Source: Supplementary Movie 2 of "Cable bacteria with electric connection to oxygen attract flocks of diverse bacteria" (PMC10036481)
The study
Cable bacteria are long filaments that conduct electrons from sulfide in anoxic sediment to oxygen. The authors film a freshwater enrichment (Ca. Electronema aureum GS plus native sediment bacteria) in glass slide chambers, with sediment in a central trench and oxygen entering at the coverslip edge, and study the motile bacteria near filaments.

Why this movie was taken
It belongs to the laser-cutting experiments. A filament reaching from sediment to oxygen was cut mid-length, in a stretch with motile bacteria swimming around it. After the cut, the right part still reaches oxygen and the left part does not. No fluorescent markers; 100× magnification, apparently dark field (bright objects on dark). 250 frames, about 88 ms apart, 22 s in total; the legend places the cut at frame 53. The methods say slides were moved between the cutting and filming microscopes (under 1 min), so there may be an unfilmed gap and a shift of view there. No scale bar or clock is visible.

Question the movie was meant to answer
Does cutting the filament change how motile bacteria are distributed around each of its two parts?

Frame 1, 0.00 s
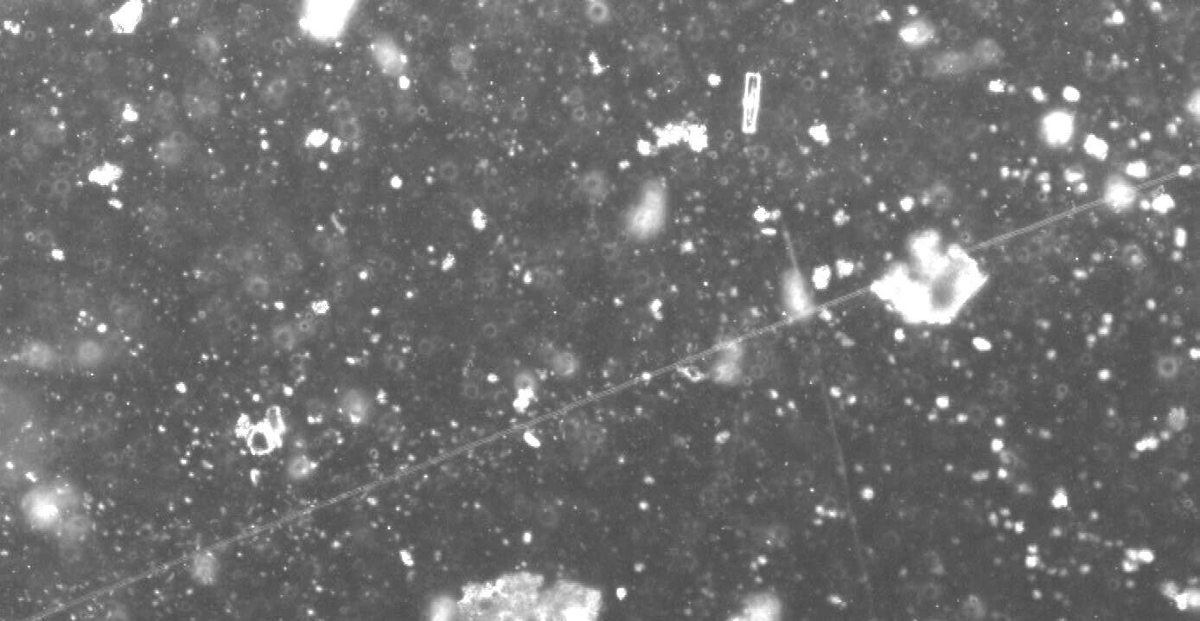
The central player is one cable bacterium, a chain of many cells sharing a cell envelope. In other work, conductive fibres in that envelope carry electrons from cells oxidising sulfide in anoxic sediment to cells reducing oxygen at the far end. Here the filament crosses the field unbroken, running from the sediment side toward the oxygen side as a continuous, faintly double-edged line, probably its two lateral edges scattering light. It passes a large mineral or detrital aggregate, and a thinner filament, perhaps another bacterium, crosses its path.

Around it lie sediment particles and many tiny scatterers, some presumably the native motile bacteria. The finest specks look denser toward the sediment side, including along the filament, but a single still cannot separate swimmers from drifting particles.

Motile cells gathering around a filament without touching it might be using it as an electron sink, perhaps through diffusing shuttle molecules, or might be following chemicals it releases. The cut tests this: the sediment-side part loses its route to oxygen while the other part keeps it. If swimmers need a working electron sink, they should leave the disconnected part and persist around the connected one. For now the filament is physically intact and presumably conducting, although current itself is invisible here.

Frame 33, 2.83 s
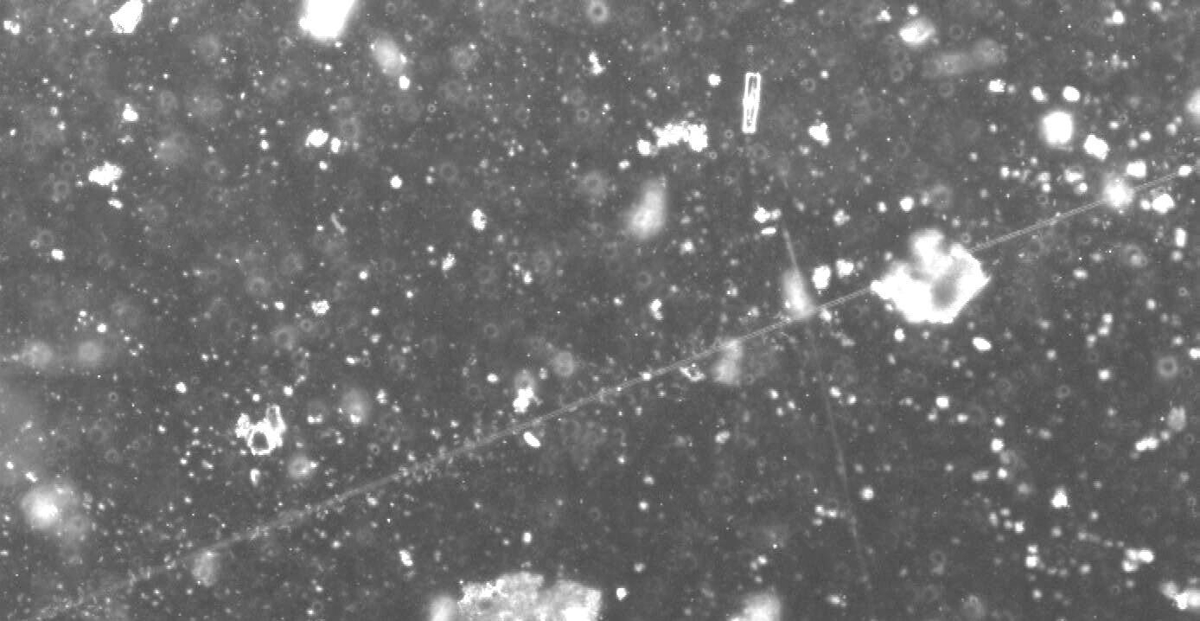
The filament is still intact, and the native bacteria keep a loose, constantly renewed crowd around it. Along its sediment-side half, specks form a grainy band hugging the filament, with changing specks several times denser than in the water alongside, and the band holds the same density it had at the start. Specks in the band often jump several times farther between frames than jittering debris would, so many are swimmers, which settles the earlier uncertainty. The crowd also stays centred on the filament instead of being swept along, so bulk flow is not what moves it.

Beyond the large aggregate, toward oxygen, the filament has a crowd too, looser and roughly two thirds as dense, but still clearly above its surroundings. If the filament acts as an electron sink, cells deeper in the anoxic stretch might gain most from it, whereas those nearer oxygen could respire directly; this is a guess, as the oxygen front is not visible here. Cells probably hold station by repeatedly turning back toward the filament, but individual tracks cannot be followed within the crowd. This is the pre-cut baseline on both sides of the future cut.

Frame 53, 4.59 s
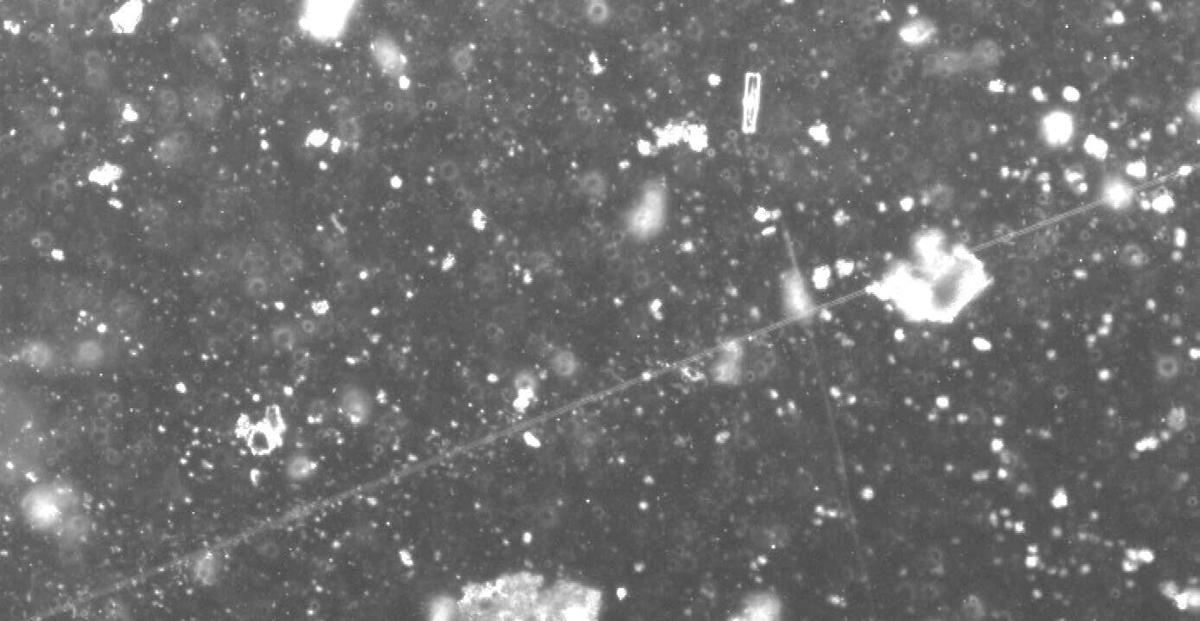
The system holds its pre-cut state: the cable bacterium still runs unbroken past the large aggregate toward oxygen, and motile bacteria still crowd loosely around it on both sides of the aggregate, most densely along the sediment-side stretch. Individual specks change place within a fraction of a second, yet the crowd neither disperses nor builds up along either stretch. That fits a balance in which cells leaving the filament's surroundings are replaced by others arriving or turning back.

By the legend's count the cut falls about here, but no gap or recoil is visible. This is therefore effectively the last intact reference, and whatever holds the bacteria near the filament, electron uptake or a released chemical, still appears to be operating. Because both stretches carry a crowd, each of the two parts made by the cut can be compared with its own earlier state.

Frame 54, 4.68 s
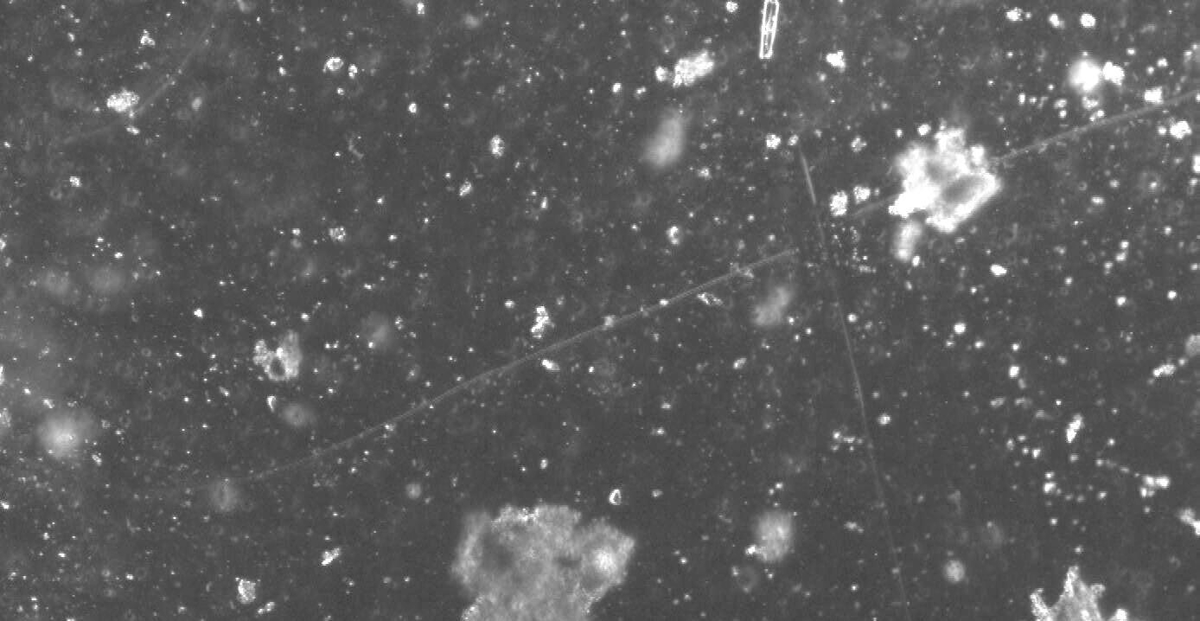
The cable bacterium has now been severed, so its sediment-side cells have lost their electron path to oxygen. The left part ends abruptly just short of the thin crossing filament, and the right part resumes beyond the gap and still runs past the aggregate toward oxygen. Fine debris in the gap is probably remnants of destroyed cells. Relative to fixed grains, the two parts have shifted slightly apart sideways, and the aggregate has moved with the right part, so it is probably attached there.

The whole view jumped between these frames, so unfilmed time, perhaps up to a minute, separates them. The dense band of bacteria along the left part has already largely gone, leaving specks scattered more evenly around it, while beside the connected part a crowd of fine specks is still in place. That contrast within one view fits swimmers dispersing where their presumed electron sink failed. Slightly changed focus is a poor explanation, since fine specks elsewhere stay sharp, but laser damage or mechanical disturbance could contribute, and the response cannot be timed from before its start.

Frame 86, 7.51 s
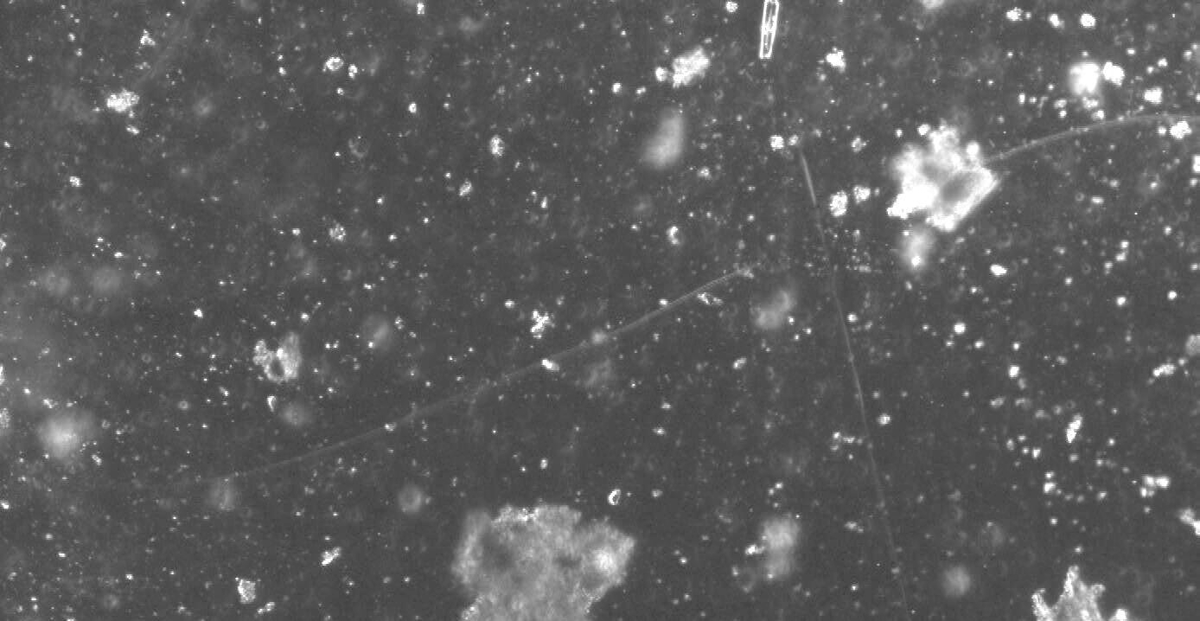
The two severed parts now move independently. The sediment-side part slides back along its own axis and drifts slightly sideways, steadily widening the gap. The oxygen-side part bends from nearly straight into a shallow bow, mostly within the first second, and its short stub between the gap and the aggregate shortens and then disappears at the aggregate's edge. Cable bacteria are known to glide (PMC12449579), so gliding probably contributes, but released tension or settling after the slide was handled could also do this. The aggregate barely shifts, which weakens the earlier idea of firm attachment: the filament may be sliding past it.

The bacteria now distinguish the two parts. Around the disconnected part only a loose, broad remnant is left, about two to three times as dense as the surroundings, compared with about nine times before the cut. Beside the connected part, beyond the aggregate, specks still crowd the filament at close to their pre-cut density. The connected part therefore keeps its swimmers through the same handling, which favours the lost route to oxygen over general disturbance. Its crowd does not visibly grow, so arrival of cells from the other part is not shown.

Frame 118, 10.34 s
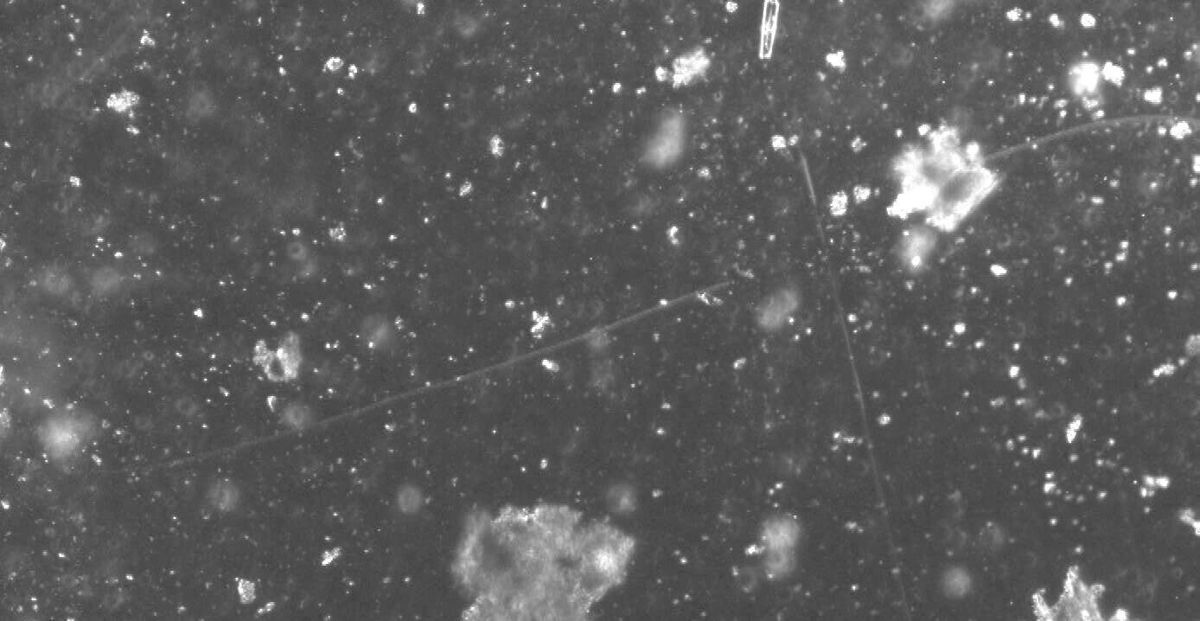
The disconnected, sediment-side part keeps sliding away from the cut, and its stretch toward the sediment swings sideways, pivoting near the cut end and becoming straighter. Most of this swing comes in one quick step about 2 s into the interval, when the filament leaves small grains it had lain beside while those grains stay put. One guess is that the filament glides or is pulled from its sediment-side end and straightens as a weak attachment gives way. Over roughly the same seconds a second, blurred filament near the sediment-side corner also drifts sideways in a similar direction, so a gentle local current or a shared pull from the sediment remains possible. The oxygen-side part, by contrast, holds its bow almost unchanged.

A thin remnant of the bacterial crowd still lies around the disconnected part, somewhat denser than the surrounding water, but no dense band forms around the filament in its new position. Beside the connected part, swimmers keep crowding the filament about five times as densely as in the water nearby, much as before the cut. The difference fits loss of the electron sink on one side only.

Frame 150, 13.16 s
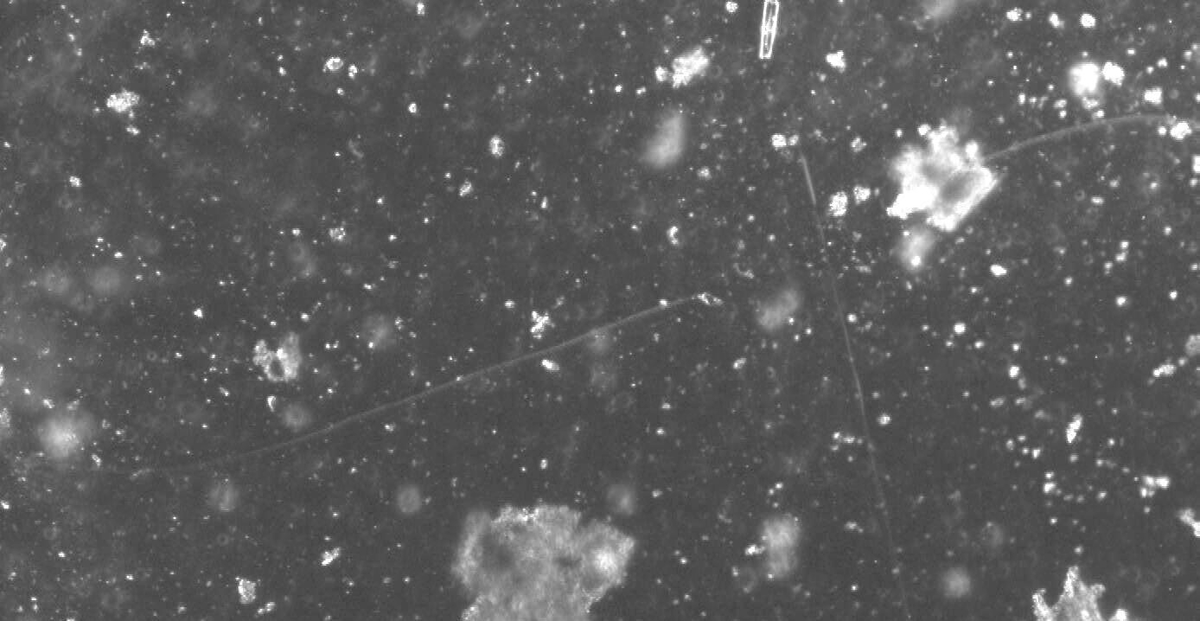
The disconnected, sediment-side part no longer swings, but its body keeps sliding along its own axis at a steady pace, roughly two to three filament widths per second and a little faster than just after the cut. Its cut end reaches a small stationary grain, which hides the tip instead of holding it, since the rest of the filament does not slow, and the filament takes on a gentle curve where it was nearly straight. Steady motion along the long axis fits gliding or a constant pull from the sediment-side end better than sideways flow or elastic recoil.

Around the disconnected part the remnant of the bacterial crowd has almost melted into the surroundings, although the filament itself has settled, which makes its swing a less likely reason for the missing crowd. The connected part keeps its bow beyond the aggregate, and fine specks beside it keep changing position while larger grains stay fixed. They remain several times denser there than in the water nearby, so swimmers still gather along a filament that presumably conducts to oxygen, though their number does not rise.

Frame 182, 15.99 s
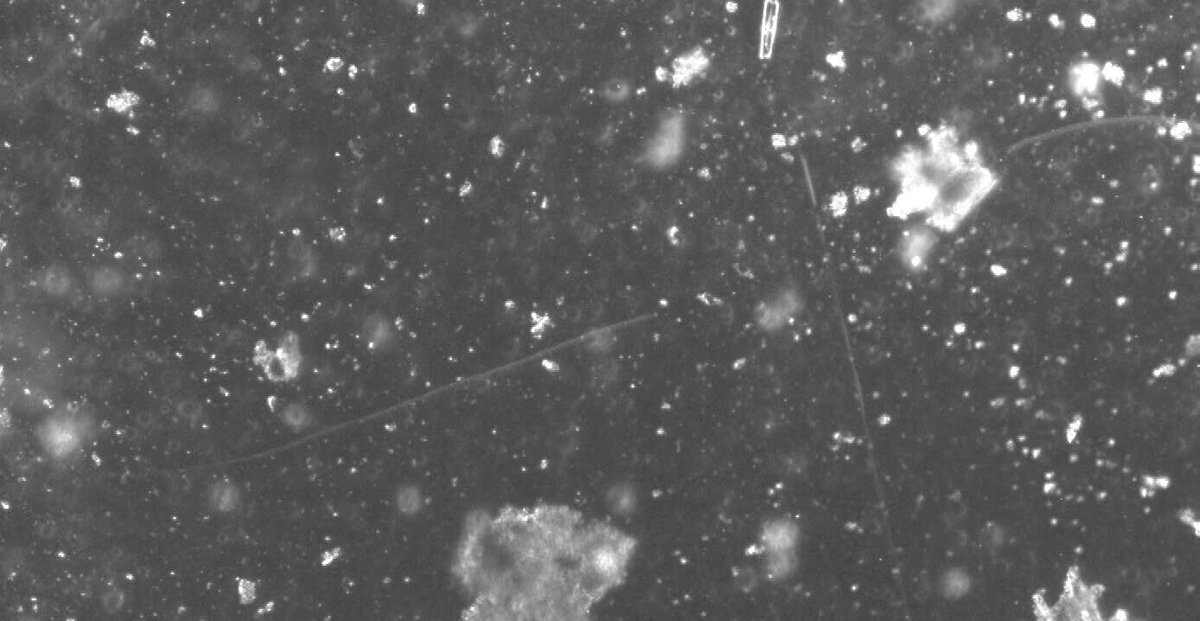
Both severed parts are withdrawing from the cut along their own axes, in opposite directions. The disconnected part slips back past the small grain at an almost constant speed, and the grain stays put in the open gap, so it was not holding the tip.

On the oxygen side, the connected part's end comes clear of the aggregate in the second half of the interval and moves on toward oxygen at about the same speed, while the aggregate stays still. This supports sliding over firm attachment, and suggests the stub lost earlier was drawn back beneath or behind the aggregate. Opposite retreats by two pieces of one filament argue against a single local current. Gliding by each part's own living cells is plausible, but pulling from the unseen ends remains possible.

The swimmers now give a clear difference. Around the disconnected part fine specks are no denser than in the water alongside, so the last of its crowd has dispersed during the filmed seconds. Beside the connected part they are somewhat fewer than before, but still about two to three times as dense as their surroundings.

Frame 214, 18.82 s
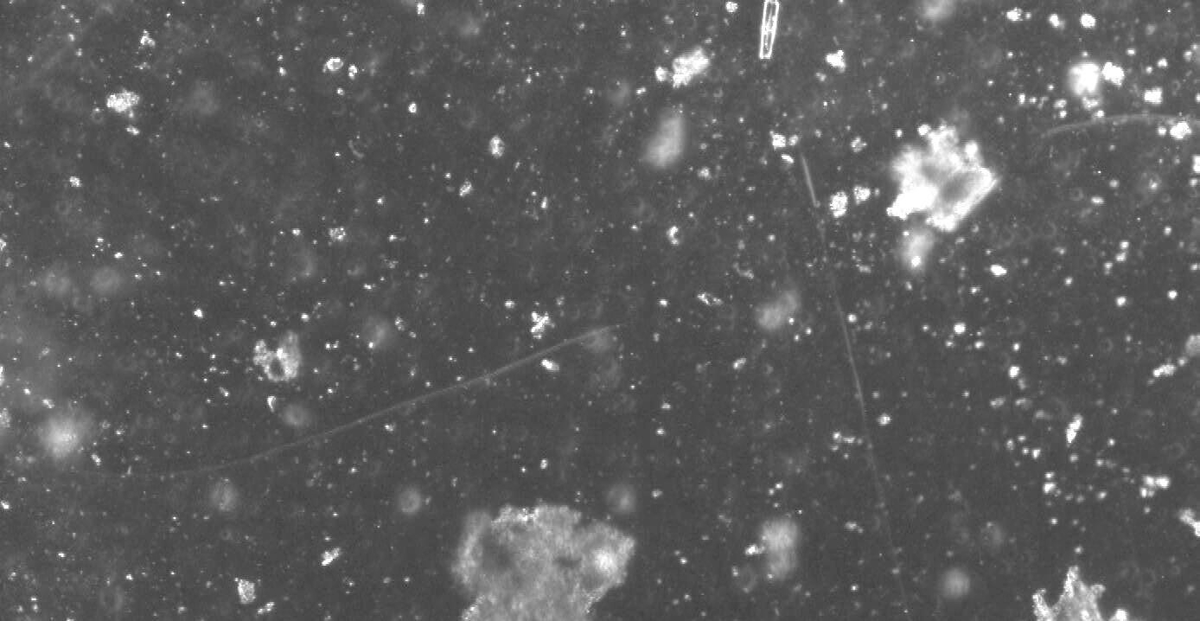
Both severed parts keep sliding away from the cut in opposite directions, and neither pauses. The disconnected part's cut end withdraws at the same steady rate as before, while the stretch toward the sediment takes on a gentle curve. The connected part's end moves toward oxygen over a similar distance, its body following nearly the same bow. The crossing filament, aggregate and grains stay put.

Undiminished speed this long after the cut fits gliding driven by each part's surviving cells better than elastic recoil, which should decay. A constant pull from the unseen ends remains possible, and blurring of the connected tip makes its retreat somewhat less certain.

The contrast between the parts persists. Around the disconnected part the few moving specks are no denser than elsewhere. Beside the connected part swimmers still come and go at about two to three times the surrounding density, without building up. Moving specks have become fewer across the whole view, so part of the decline beside the connected part is general and not a response to the filament.

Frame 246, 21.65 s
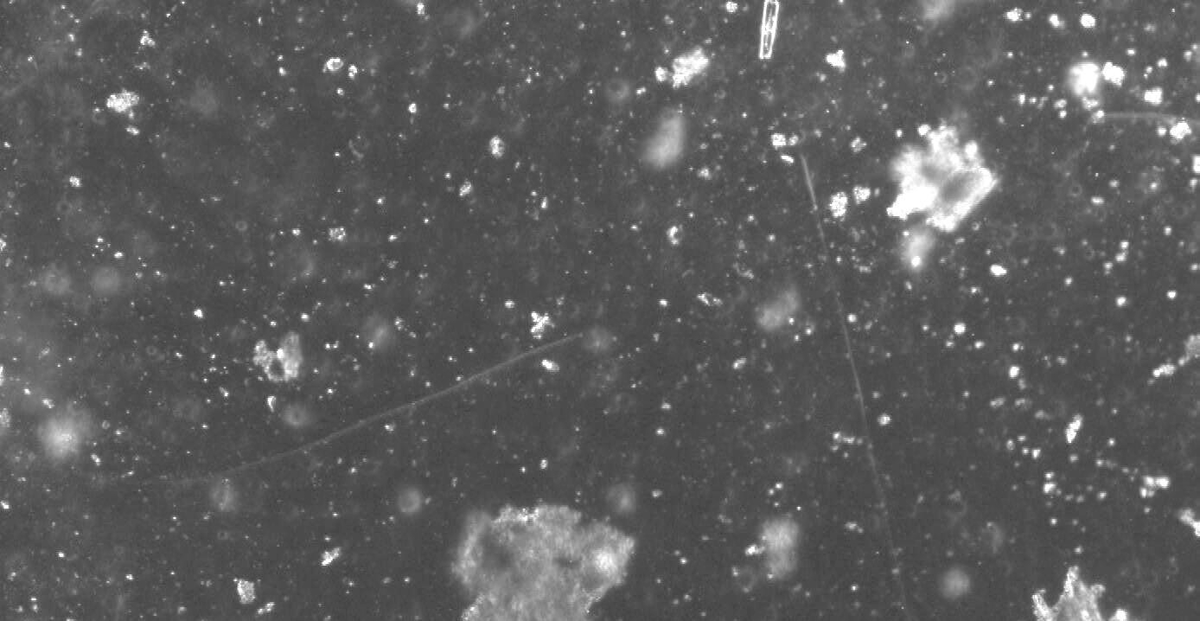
Both severed parts continue to draw apart, each along its own axis. The sediment-side part slides without stopping: its faint tip is hard to see while it crosses a blurred particle that stays put, but the body behind keeps moving evenly, and the tip has passed the particle by the end. The oxygen-side part's visible end recedes further toward oxygen until it reaches a grain that hides it. Steady sliding this late again favours gliding by surviving cells over recoil, but pulling from outside the view is not excluded.

No bacterial crowd has re-formed around the disconnected part, where moving specks are as sparse as in the open water, compatible with swimmers losing an electron sink they reached through the filament. Along the short stretch of the connected part still in view, swimmers remain several times denser than nearby, while they have thinned along the path its end has vacated. The movie thus shows the crowd lost where the route to oxygen was broken and kept where it was not. Most of the departure was not filmed, one filament was cut, and laser damage could still contribute.

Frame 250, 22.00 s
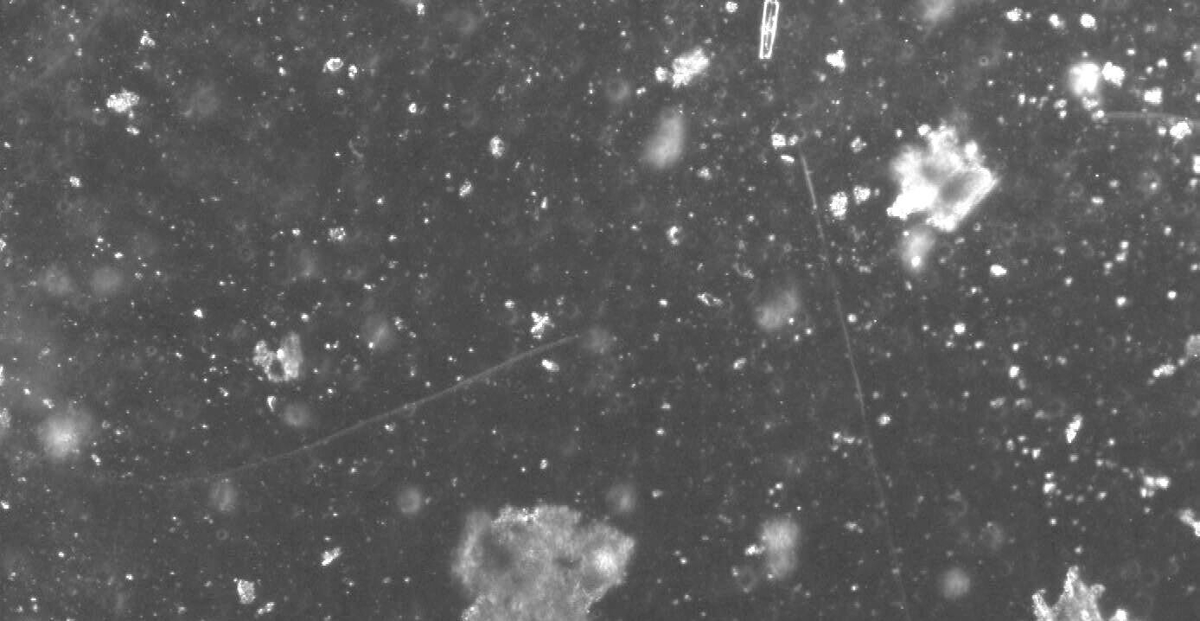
The system barely changes in this last third of a second. The disconnected part slips back very slightly along its own axis, continuing its steady retreat, though the shift is close to the limit of what its faint tip allows. The connected part's visible end appears to stay in place, but a grain covers it.

Away from the filament, on the sediment side, small faint specks jiggle while the grains hold still. Most shift only a short way about the same spot, much like the debris in the gap, so they are largely particles or resting cells in Brownian motion, with some swimmers probably among them. They therefore say little about whether the bacteria that left the disconnected part are still swimming. A few moving specks still accompany the connected part and almost none the disconnected one, but an interval this short adds no new evidence on why.

